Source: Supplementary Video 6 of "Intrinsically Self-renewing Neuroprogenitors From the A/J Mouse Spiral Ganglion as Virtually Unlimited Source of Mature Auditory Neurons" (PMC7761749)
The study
The authors grow sphere-forming progenitor cells from the spiral ganglion (auditory nerve ganglion) of A/J mice, differentiate them by withdrawing growth factors, and compare their properties with human fetal sphere-derived cells and mouse spiral ganglion explants.

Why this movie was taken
It belongs to a set testing calcium signalling after glutamate, ATP or kainate. By its number, it shows human fetal sphere-derived auditory neuron cultures, differentiated 7 days, given 100 µM ATP. Human samples were scarce, so the same sample had first received kainate; the medium was removed and ATP added a few minutes later. Cells are loaded with the calcium dye FLUO-8. Frames show a single field, with a pseudo-colour signal (blue through magenta and red to yellow; colour scale not given) over a greyscale image of the cells. Methods state one picture per second for 3 min, but the file holds more distinct frames than that, so timing is uncertain. No clock, scale bar or mark of ATP addition is visible in the supplied frames.

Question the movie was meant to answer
Does intracellular calcium in these cells change when ATP is applied, and if so in which cells and how?

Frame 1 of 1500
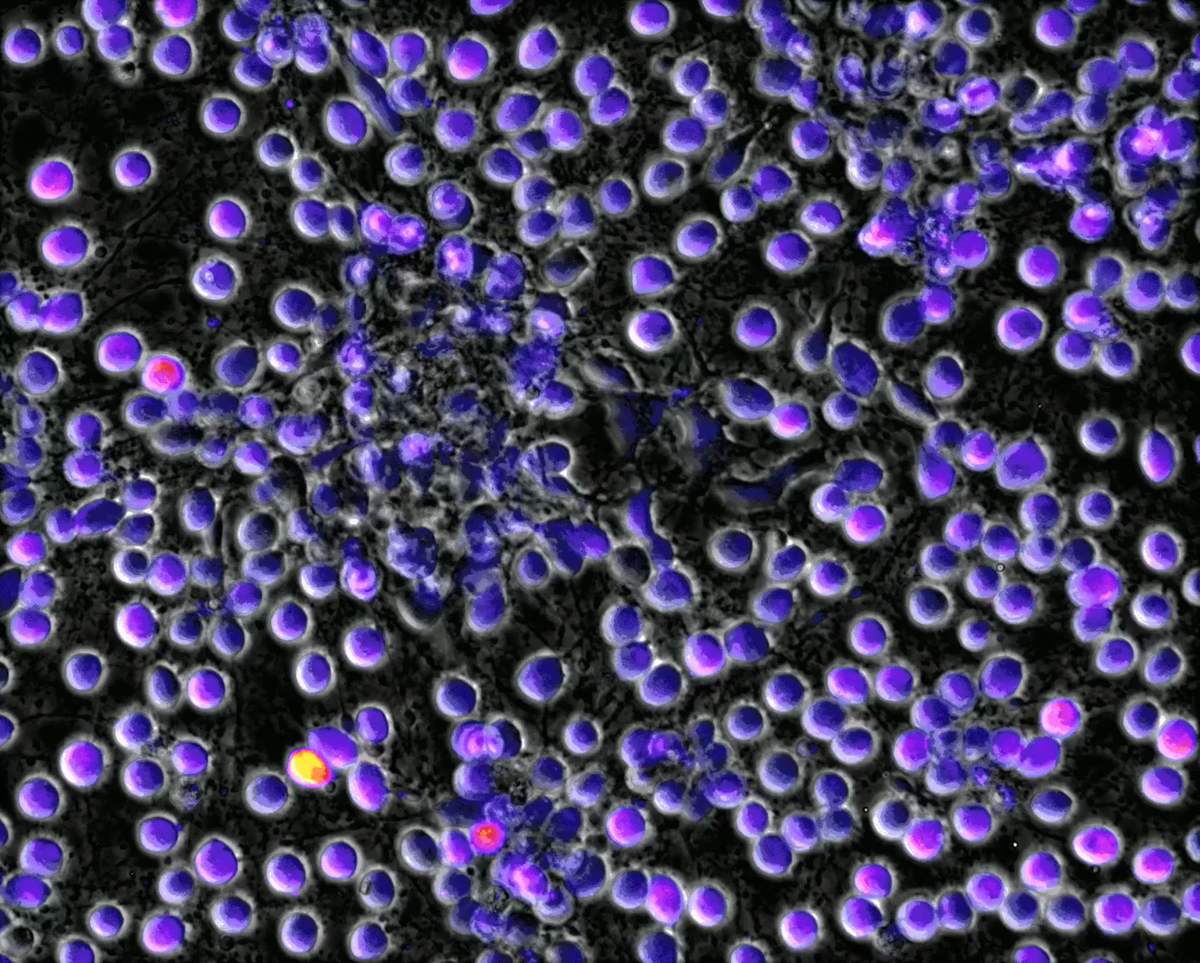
These cells grew from human fetal auditory-ganglion progenitors, and a week without growth factors should have pushed them toward neuronal and glial fates. Most are rounded, single or in small groups; others pile into clumps, probably remnants of spheres, with spindle-shaped or flattened cells and a few thin processes between them. Shape alone cannot tell neurons from glia or undifferentiated progenitors.

In cells generally, pumps and exchangers hold cytosolic calcium near 100 nM, far below the level outside. ATP can raise it by two routes: P2X channels admit calcium directly, while many P2Y receptors act through phospholipase C and IP3 to release it from the endoplasmic reticulum. Spiral ganglion neurons and glia are both known to carry purinergic receptors, so either could respond.

Here nearly all cells give low FLUO-8 signal, consistent with a largely resting population. One rounded cell is near the top of the scale and a few others are moderately raised. These may be spontaneously active, still recovering from kainate, injured, or simply carrying more dye, since FLUO-8 intensity also depends on loading and cell thickness. The flattened cells' dimness may likewise reflect thinness. ATP timing is unmarked, so I treat this as a provisional baseline; change within each cell will be the real test.

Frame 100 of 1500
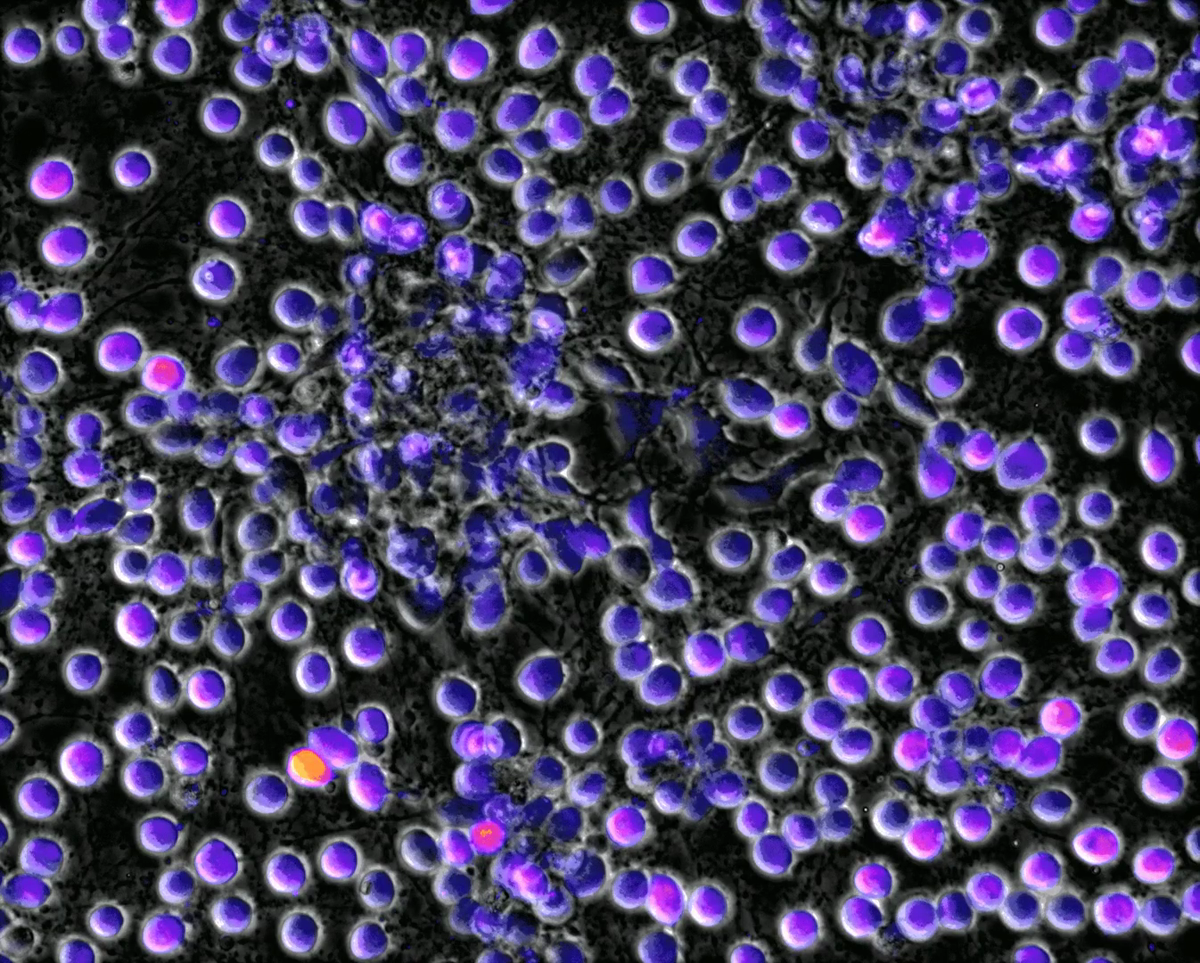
The culture is close to rest: most cells hold their FLUO-8 level, and the only gains are very small ones, commoner on the side of the field with the loose clusters than around the central clump. Either ATP has not yet reached the cells, or a response is only beginning.

The clearest change is a fall in the brightest cells. The rounded cell near the top of the scale drops a step, and the two next brightest single cells also dim. They may be clearing a calcium load left by kainate, with plasma-membrane pumps and Na⁺/Ca²⁺ exchange exporting it and SERCA returning some to the endoplasmic reticulum. Dye leaking from damaged cells would look similar, as would photobleaching, which removes most signal from the brightest cells. The movie renews its picture only once in this stretch, so two samples cannot show whether these cells fall smoothly or were caught between spontaneous spikes. The nearly stable majority gives a usable baseline for judging any later ATP response.

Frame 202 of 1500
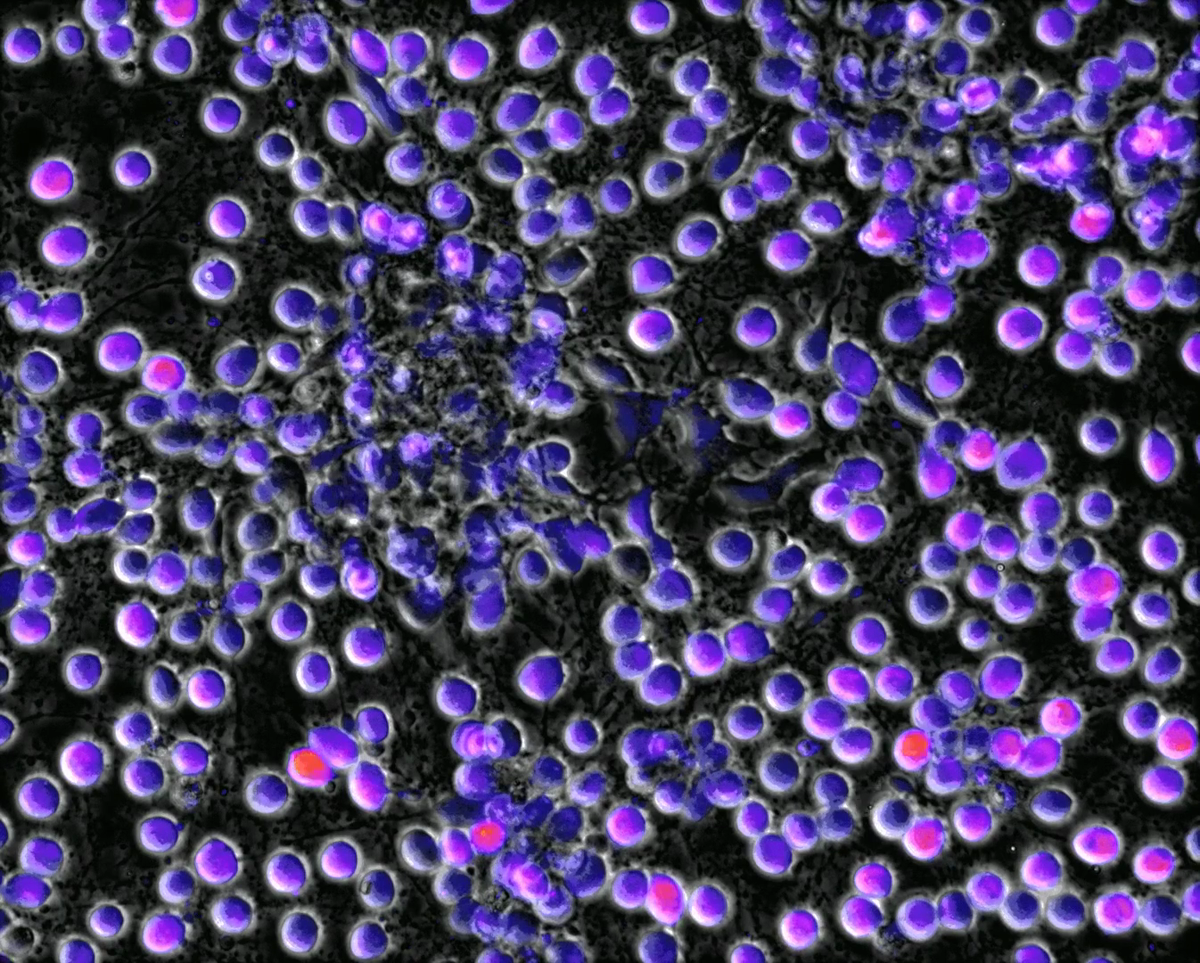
Calcium is now rising slightly across much of the culture, in about two thirds of the cells and clearly in about a fifth. The strongest gain is in a rounded cell at the edge of a loose cluster, whose FLUO-8 signal climbs at each renewal of the picture and has not levelled off. More than four in five cells on that side of the field rise, against about three in five on the far side, while cells inside the central clump hardly change.

A shallow rise in many separate cells at once fits a shared cause acting through the medium better than spontaneous activity in a few. ATP arriving first on one side is possible, but so are warming or stress after the medium change, a lasting kainate effect, or dye still becoming active. The gentle slope is unlike the steep rise that P2X opening or P2Y-driven store release gives in many cells, so I would not yet call this the ATP response.

The initially brightest cell keeps dimming. Opposite trends in different cells mean that bleaching or a field-wide brightness change cannot explain everything.

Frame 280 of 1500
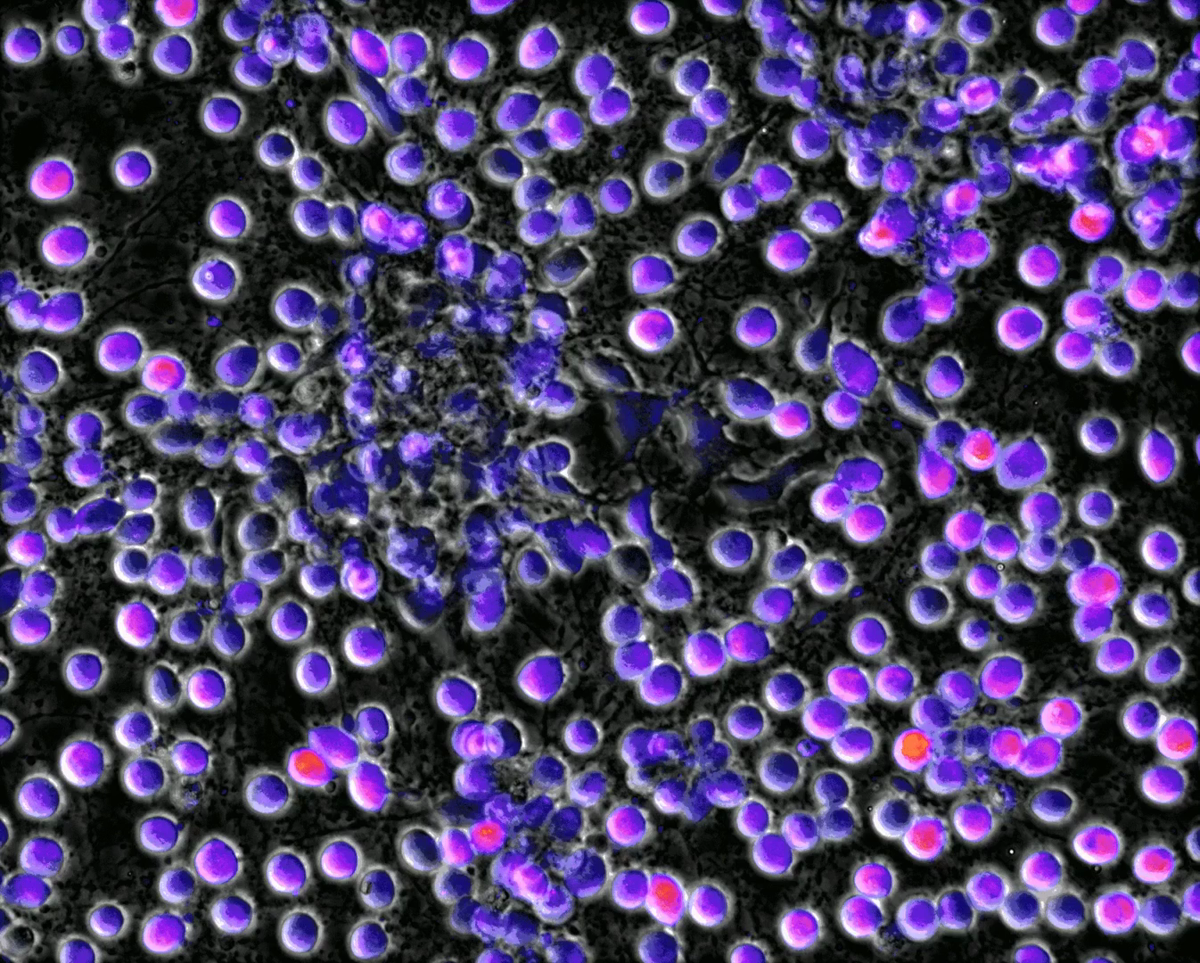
The shallow calcium rise continues across much of the culture: about six in ten cells gain a little FLUO-8 signal, though only about one in twenty gains clearly. The largest increases are in a cell in a loose cluster, an isolated cell near the flattened cells and a rounded cell near the lower margin, all on the side that was already rising. The flattened, spindle-shaped and clumped cells change least.

In many cells, P2X opening or IP3-driven store release produces a steep rise within seconds, often followed by decay. This small gain shared by many cells looks more like calcium entry slightly outpacing export, perhaps after kainate or the medium change, or like a weak response to ATP in cells with few receptors. The picture is renewed only once here, so the shape of the rise within the interval is unknown. The initially brightest cell falls a little further, which again shows that the drift is not simply a change in overall brightness.

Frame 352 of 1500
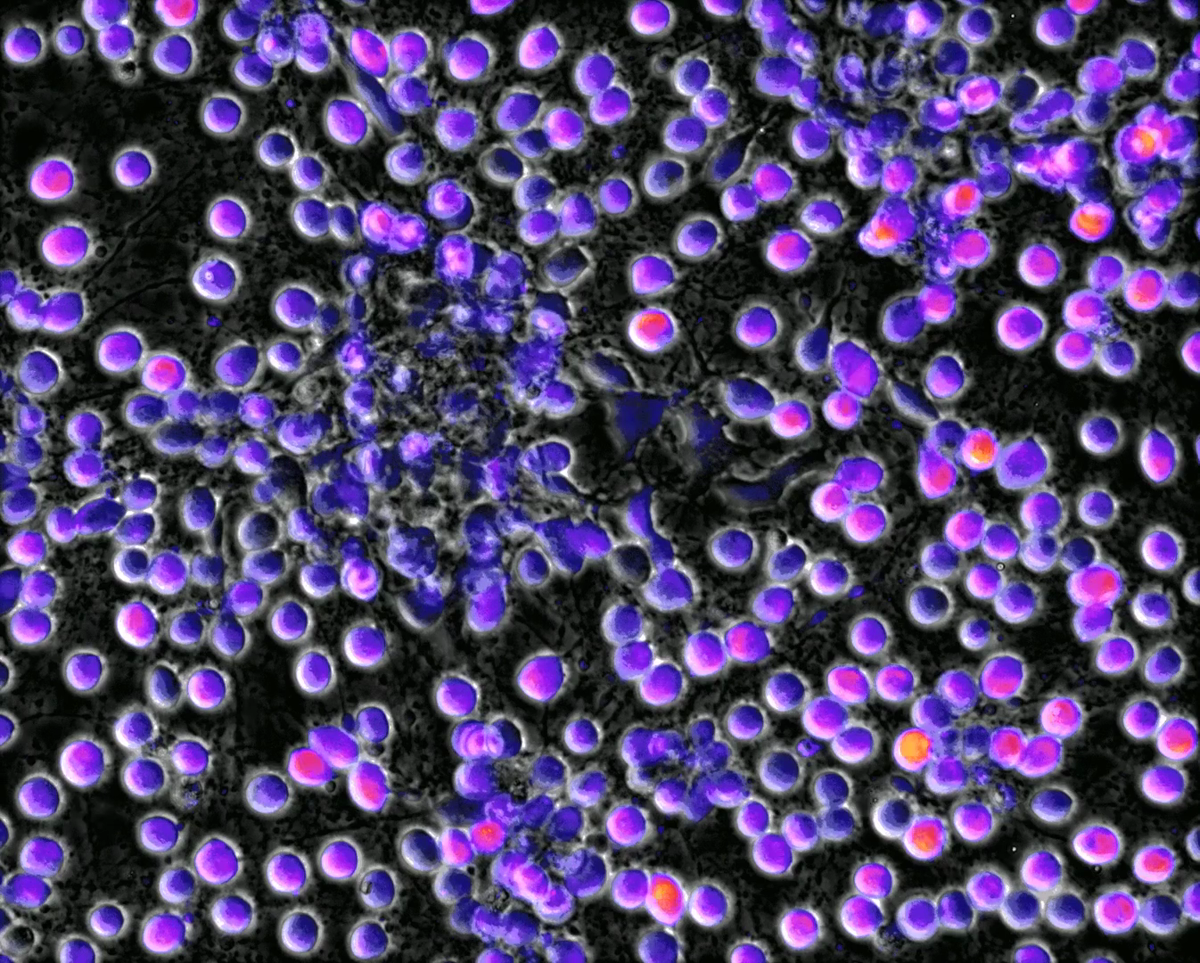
The culture-wide calcium rise is gaining pace: about three quarters of the cells gain FLUO-8 signal and about a third gain clearly. The isolated rounded cell near the flattened cells rises most, followed by cells in and beside the upper clump and in the loose clusters. Both sides of the field now take part, while the flattened cells and much of the central clump stay dim.

Rises in so many separate cells, without an advancing front, fit an influence reaching them through the medium better than signalling between neighbours. This may be a slowly developing ATP response through P2X entry or P2Y-driven store release, but the cells were already creeping up and I see no distinct moment of onset. Because all cells are refreshed together with each new picture, the apparent simultaneity says little about synchrony.

The cell that began brightest again loses signal, so recovery or dye loss continues there.

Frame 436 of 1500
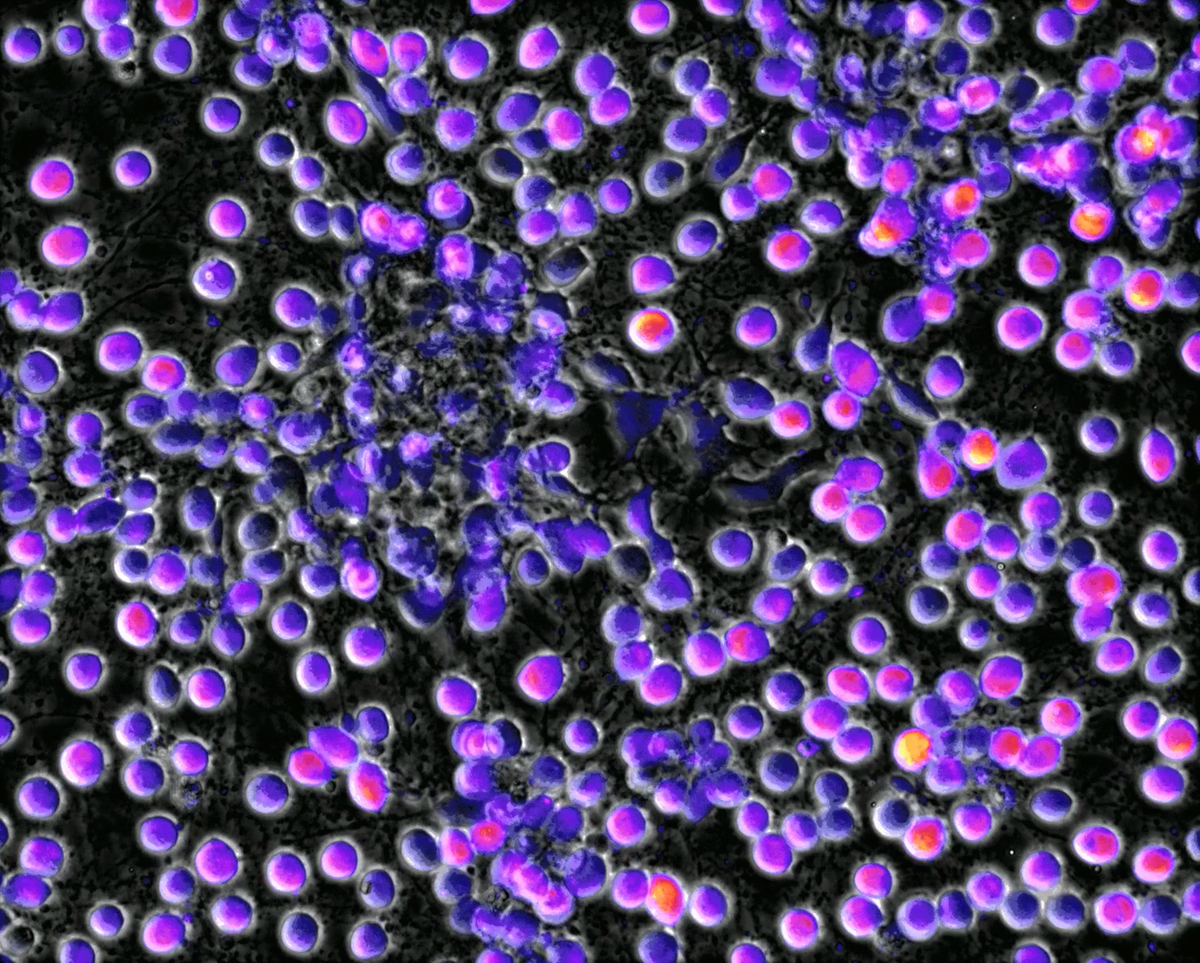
Most of the culture keeps loading calcium slowly: about seven in ten cells gain FLUO-8 signal, and compared with the start of the movie about two thirds are now visibly higher. The clearest gains are in rounded cells beside the upper-right clump and near the flattened cells. Cells within the central clump lag, and the flattened and spindle-shaped cells do not visibly change.

Bath ATP opening P2X channels or driving P2Y-linked store release would usually bring a steeper rise, often followed by decay. A slow, lasting gain in most rounded cells fits entry slightly exceeding export throughout the population. That could be a weak ATP effect, the aftermath of kainate or handling stress, or FLUO-8 still being converted to its active form inside cells; the movie does not separate these. The lag of the clumped and flattened cells, together with the steady dimming of the initially brightest cell, argues against a simple increase in overall brightness.

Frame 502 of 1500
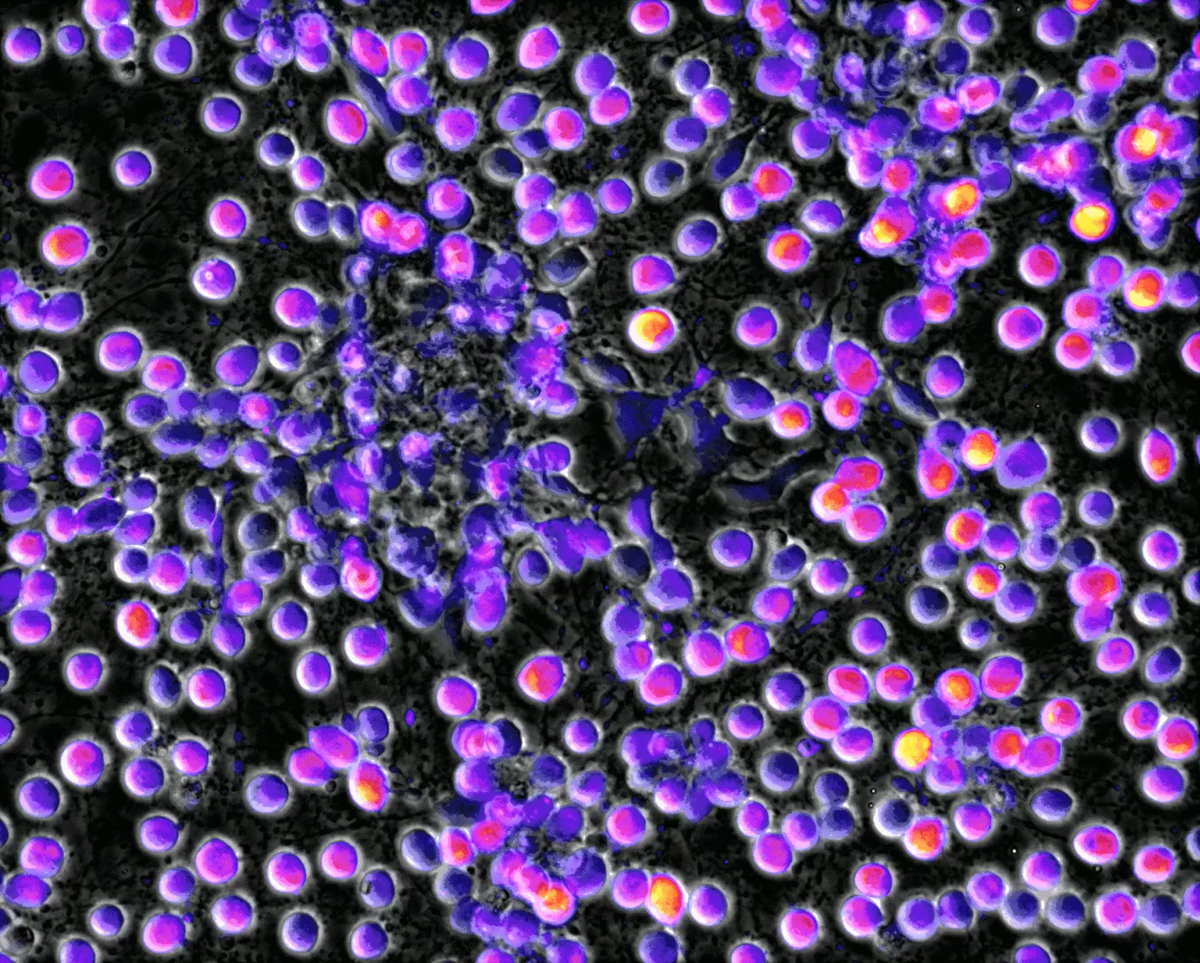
The culture-wide calcium rise steepens: about four in five cells gain FLUO-8 signal and about two in five gain clearly. Two rounded cells on the loose-cluster side jump most sharply, along with a rounded cell in the lower clump. The central clump now joins, with patches at its right edge brightening, and thin processes beside the flattened cells show more clearly.

Rises in cells far apart without a travelling front fit a stimulus arriving through the medium, probably ATP opening P2X channels or triggering P2Y-driven store release. The change is an acceleration of a rise already under way rather than a distinct onset, so it cannot mark when ATP arrived. Unequal gains, with about a fifth of cells unchanged, may reflect receptor number or cell type. A slight overall brightness shift would not explain the sharpest single-cell jumps. All cells are redrawn together with each new picture, so their synchrony is partly imposed by the movie.

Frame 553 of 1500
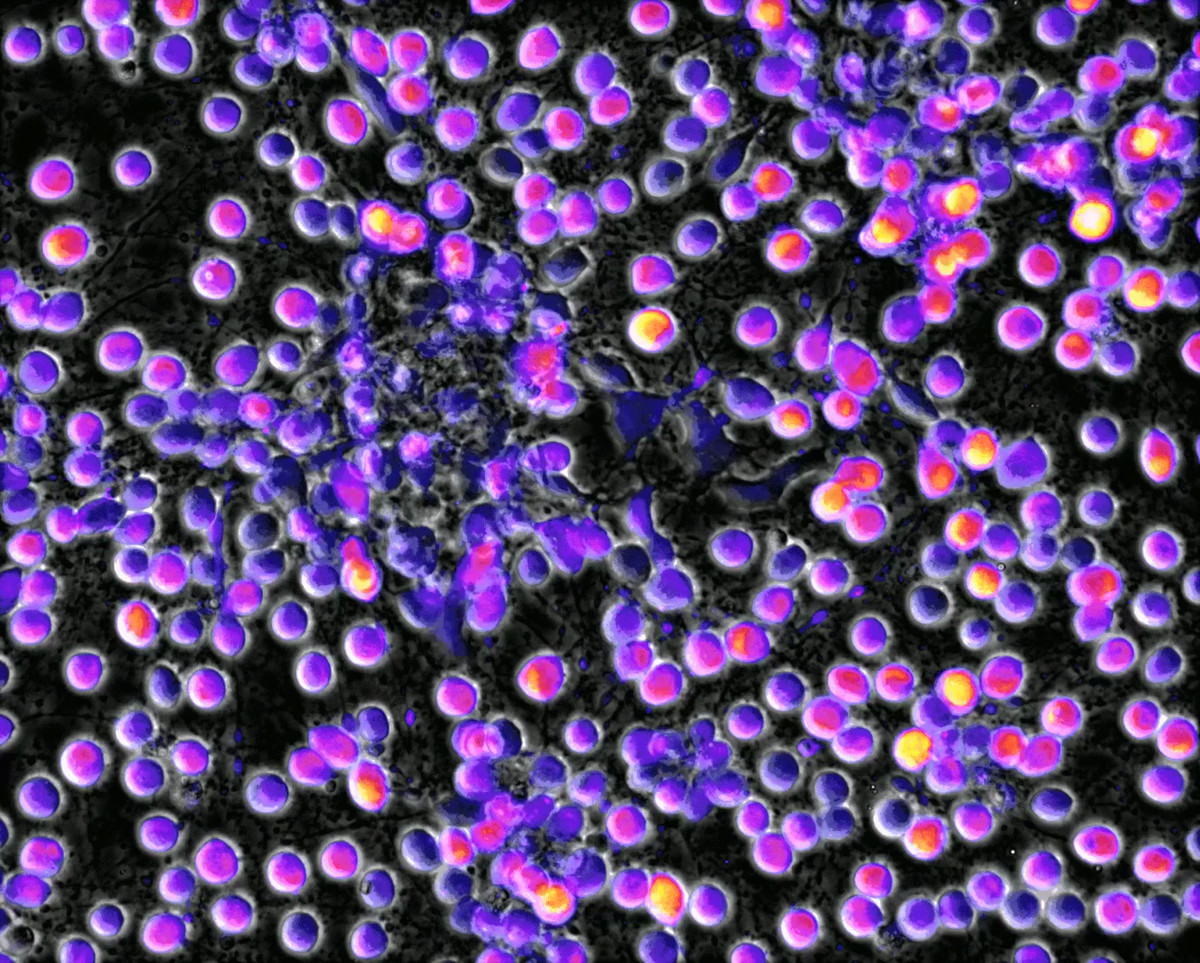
The central clump now joins the rise strongly while most of the culture keeps gaining calcium slowly. FLUO-8 signal about doubles on the display scale in the cell at the clump's right edge and in the elongated cell at its lower edge, and one of the pair at the top climbs to near the top of the scale. A broad process at the lower margin brightens a little. Outside the clump about seven in ten cells gain, mostly slightly, and scattered cells in the upper-right and lower-right clusters rise strongly.

The large gains in particular cells, next to others that barely change, make a field-wide brightness shift unlikely. Clumped cells, some with processes, may carry more purinergic receptors or be healthier and more differentiated, though shape cannot identify them; they are also starting later than the rounded cells. P2X entry or P2Y-driven store release could produce such gains. Local signalling within the clump could add to them, but no spreading front is visible. The picture is renewed once here, so the speed of the jump is unknown.

